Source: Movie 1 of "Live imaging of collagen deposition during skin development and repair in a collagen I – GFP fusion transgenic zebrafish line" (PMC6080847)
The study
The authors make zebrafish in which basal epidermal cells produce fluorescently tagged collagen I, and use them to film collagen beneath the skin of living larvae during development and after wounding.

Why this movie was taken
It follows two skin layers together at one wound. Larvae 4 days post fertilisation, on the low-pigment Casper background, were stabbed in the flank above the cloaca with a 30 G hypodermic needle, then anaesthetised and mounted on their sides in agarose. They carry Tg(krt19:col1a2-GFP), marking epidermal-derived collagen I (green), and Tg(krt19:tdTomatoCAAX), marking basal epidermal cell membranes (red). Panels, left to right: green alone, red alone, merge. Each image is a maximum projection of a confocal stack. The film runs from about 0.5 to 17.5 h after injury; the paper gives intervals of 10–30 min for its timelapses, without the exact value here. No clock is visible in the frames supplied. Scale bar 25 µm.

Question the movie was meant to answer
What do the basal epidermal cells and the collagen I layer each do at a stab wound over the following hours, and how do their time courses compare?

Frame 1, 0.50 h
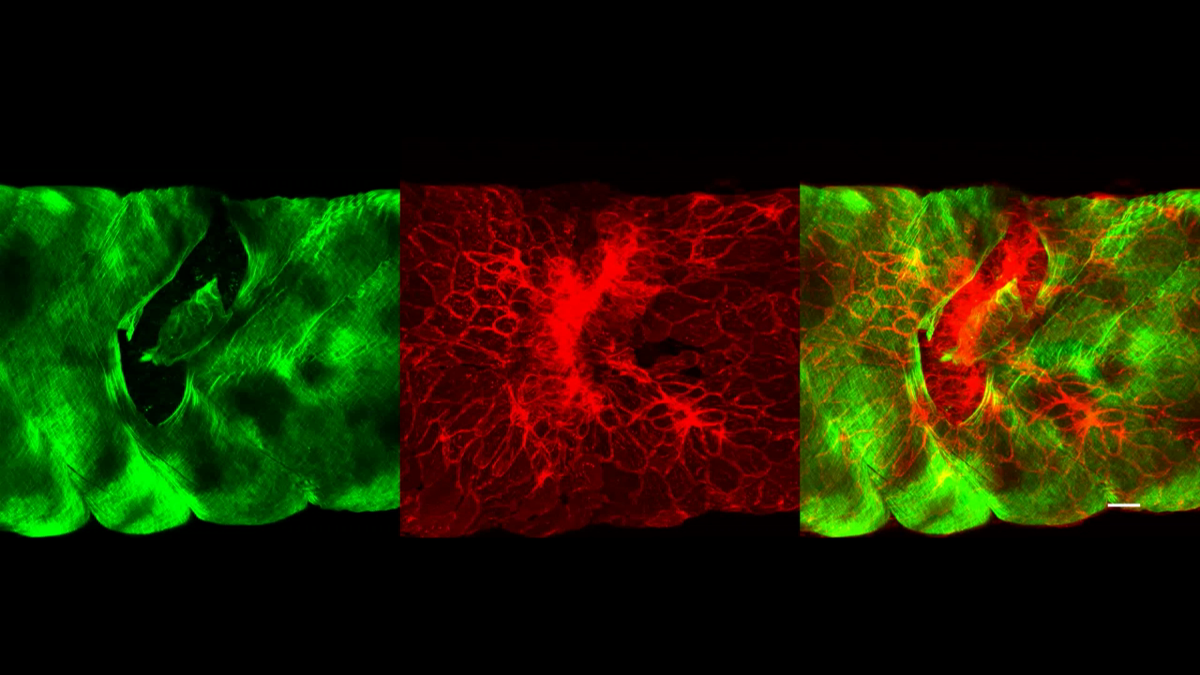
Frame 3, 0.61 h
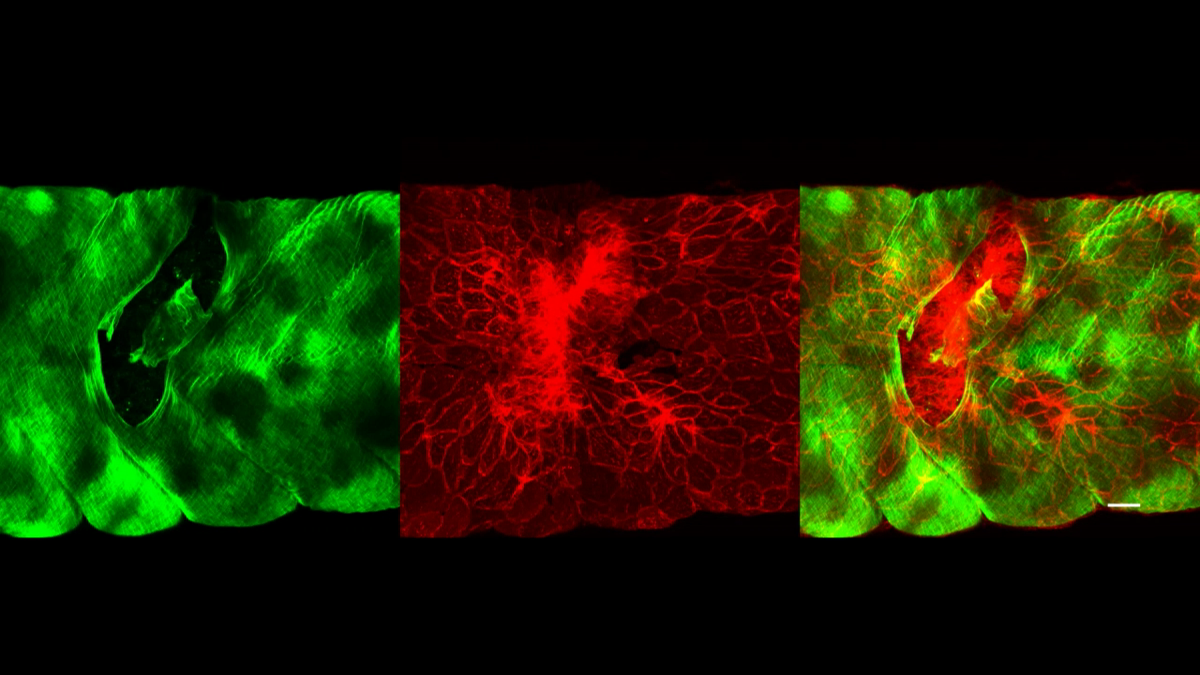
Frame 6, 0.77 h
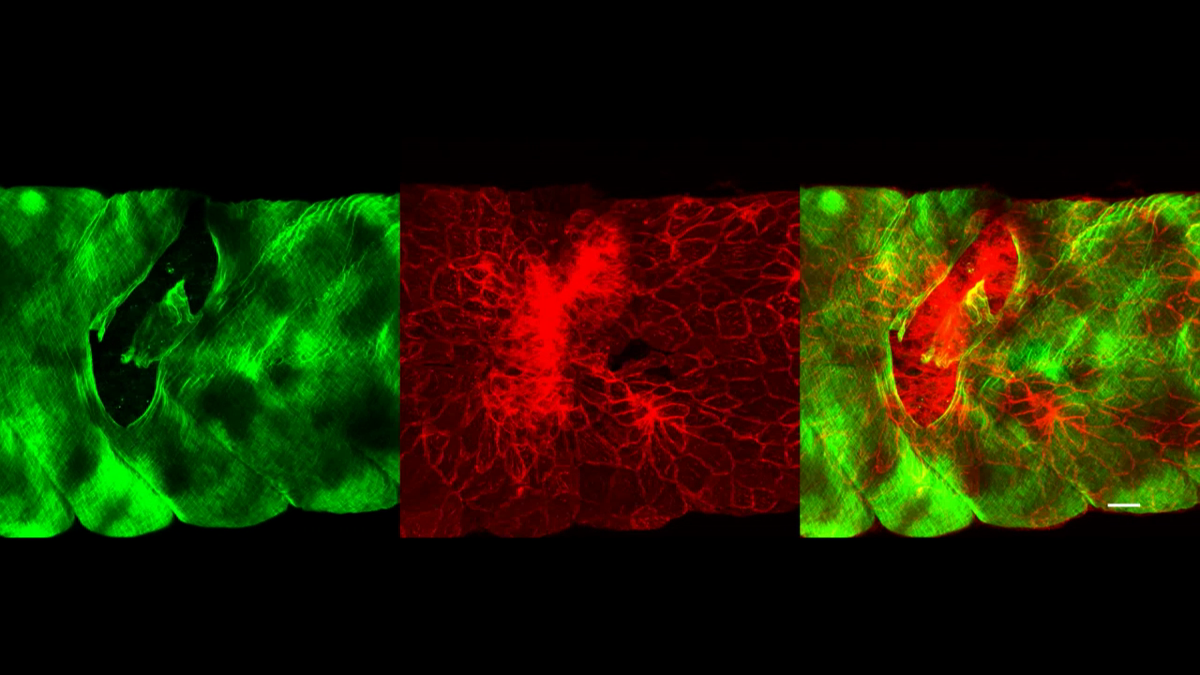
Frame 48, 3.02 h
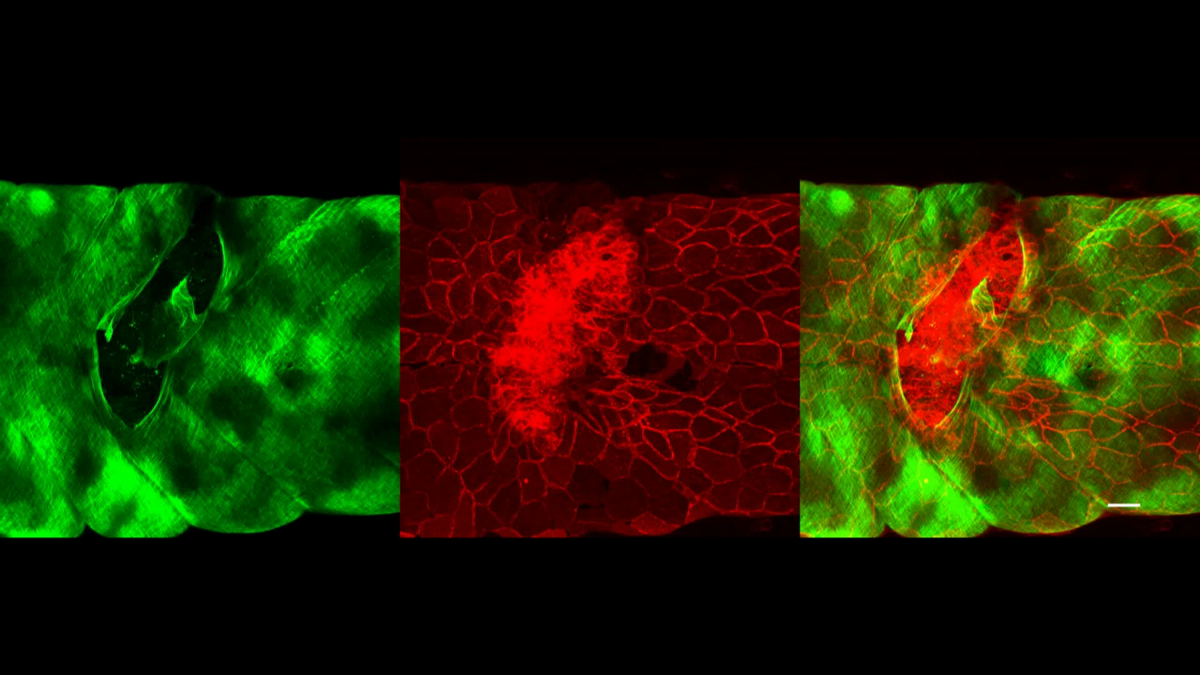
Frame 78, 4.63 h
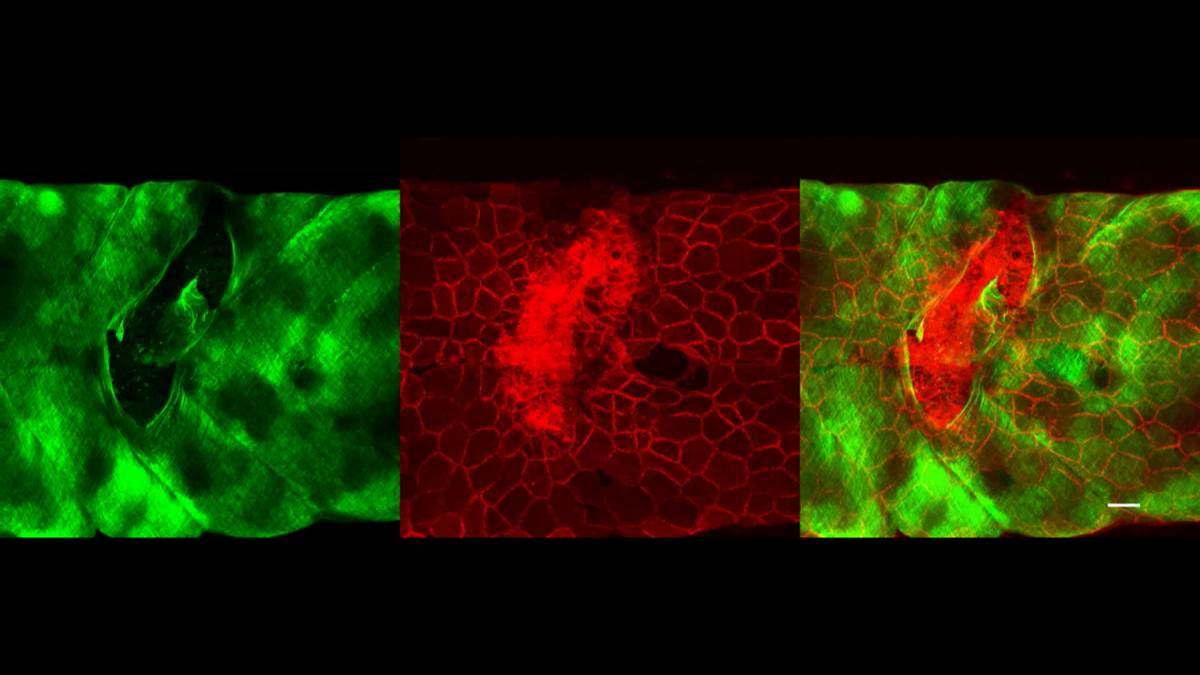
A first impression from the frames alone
Probable neuromast is carried off its collagen pore and returns over hours. Seen: the unlabelled patch starts anterior to a sharp collagen pore, shrinks while cells converge, enlarges after about 1.1 h, loses its crossing strip near 6 h and lies over the pore by about 7-11 h. The collagen margins stay fixed. Established: lateral-line axons pass through such pores in this line, as cited in the notes. Inference: epidermis and sense organ slide as a unit over stationary matrix and then recoil, so the nerve would be sheared and released. The slow return suggests retained tension or an axonal tether rather than fresh migration.

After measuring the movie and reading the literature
Probable sense organ returns to its collagen pore
In one wounded zebrafish larva, a red-free patch that is probably a lateral-line sense organ shifts about 25 micrometres over fixed collagen until it covers a small hole like those its nerve uses, but whether the organ itself moved or skin cells slid across it was not tested.

Fish sense water movement with small organs, neuromasts, set in the epidermis. Nerve fibres lie beneath the skin and reach each primary trunk organ through a small hole in the collagen layer. In this movie an oval patch without the basal-cell label lies on the midline behind the wound, near a small collagen hole. The first reader proposed that a neuromast was carried off its hole and then returned.

What cannot be tested comes first. There is no organ or nerve marker, no frame before wounding and no depth information. The outward displacement, nerve shear, tension and tether are untested, and this is one patch in one larva.

The patch's shift is real. I removed the fish's drift by tracking the dark pit beside the hole, and nearby collagen hardly moves relative to it. The patch centre lies 42 µm wound-ward of the pit at 0.5 h, 36 µm at 3 h, 17 µm at 6.9 h and 15 µm at 11 h. Its area halves, then quadruples. Its rear edge reaches the hole at about 6.2 h. It ends covering the hole but is not centred on it.

One detail changes. A second small unlabelled gap lies beside or over the pit from the start. The red strip between the gaps becomes the rear rim of the advancing patch, and the small gap closes.

Identity is inferred. The hole measures 8–13 µm² in 9 of 9 time points, matching lateral-line gaps in this fish line, 12.5 ± 5.5 µm². Similar patches occur in unwounded skin in Fig. S6.

The mechanism is only partly supported. Between 3 and 6.9 h the patch moves 19 µm, and 0 of 43 accepted tracking points in the surrounding basal layer move as far; the largest moves 8 µm. Borders hugging the front do follow it. Earlier, at 1.1–3 h, 11 of 11 nearby dorsal and posterior points move the same way as the patch, so sheet relaxation may explain the first 5 µm.

The main rival is that basal cells slid across a nearly stationary organ. The two gaps span about 55 µm with a fixed rear edge, and the small gap overlaps the pit by 2–3 h. The patch's coherent outline and advancing front edge favour true movement, at about 55–60%.

The source paper does not mention the patch. The nearest opened papers describe fixed lateral-line gaps and burn-driven dragging of skin axons. I found no report of a neuromast returning to its pore. A hair-cell and axon marker filmed from before wounding would decide it.

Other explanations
1. Changing basal-cell cover over a nearly stationary neuromast (~30%). For: the two gaps plus the strip span 55–56 µm from 2.2 to 4.6 h with a fixed posterior edge at +3 to +5 µm; the small gap already overlaps the pit by 2.2–3 h, and red is already low at the pore at 3.0 h (0.48), covered at 4.6 h (1.00) and low again from 6.2 h. If both gaps are one organ, it was over its pore by 3 h and a cell strip slid across it. Union centroid then moves only from -26 to -17 µm between 3.0 and 6.9 h. Against: the large patch keeps a coherent rounded outline, and its anterior edge also advances from -61 to -33 µm by 11 h.

2. Whole-sheet recoil carrying the organ (~5–10% for 3–7 h; plausible for 1.1–3.0 h, where 11 of 11 nearby points move the same way). Against, at 3–7 h: 0 of 43 points move as far.

3. Not a neuromast: torn gap or lost cell (~10–15%). For: no marker. Against: persists for 17 h, ends over a pore, similar patches in unwounded skin.

4. Drift or channel misregistration (~3%). Against: channels from the same frame, pit-fixed coordinates, neighbouring cells that do not share the motion.

5. Motor (axonal tether, active migration, pushing by anterior cells): untested. An end point at the pore fits a tether but does not show one.

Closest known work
Nearest opened: PMC12848573 (Roy & Hudspeth). Same collagen line; lateral-line axons reach primary neuromasts through preformed gaps of 12.47 ± 5.46 µm², unchanged over 3 days after nerve lesion; axons still used the natural gap in 10 of 11 larvae punctured within 50 µm of a neuromast. Same: pore size and stability. What is left as new: the large shift of a probable neuromast relative to its gap after wounding, not described in the passages read.

PMC11361710 (passages opened; Fister et al.): after burns, basal keratinocyte migration displaces sensory axons while cell bodies stay put; transection gives minimal keratinocyte movement. Differs: fin, burn, somatosensory axons, no lateral-line organ, no return in the passages read.

PMC8555980 (search listing only): strong water waves injure neuromasts, with neurite retraction; no skin wound in the abstract.

Searches for neuromast displacement, wound and return gave no direct match. These cover only titles and abstracts in openly licensed papers.

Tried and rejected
Raw image coordinates (drift of tens of px). Cumulative phase correlation was replaced by pit template tracking. The strict 0.35 threshold loses the patch in some frames, so 0.45 is quoted. Cell points failing the forward-backward check were dropped (10 of 53 seeds at 3.0–6.9 h). Blocky frames 15–40 were not used for fine claims. A repeat was sought in mmc3, which lacks the label. Whole-unit recoil at 3–7 h was rejected, but not for 1.1–3.0 h.

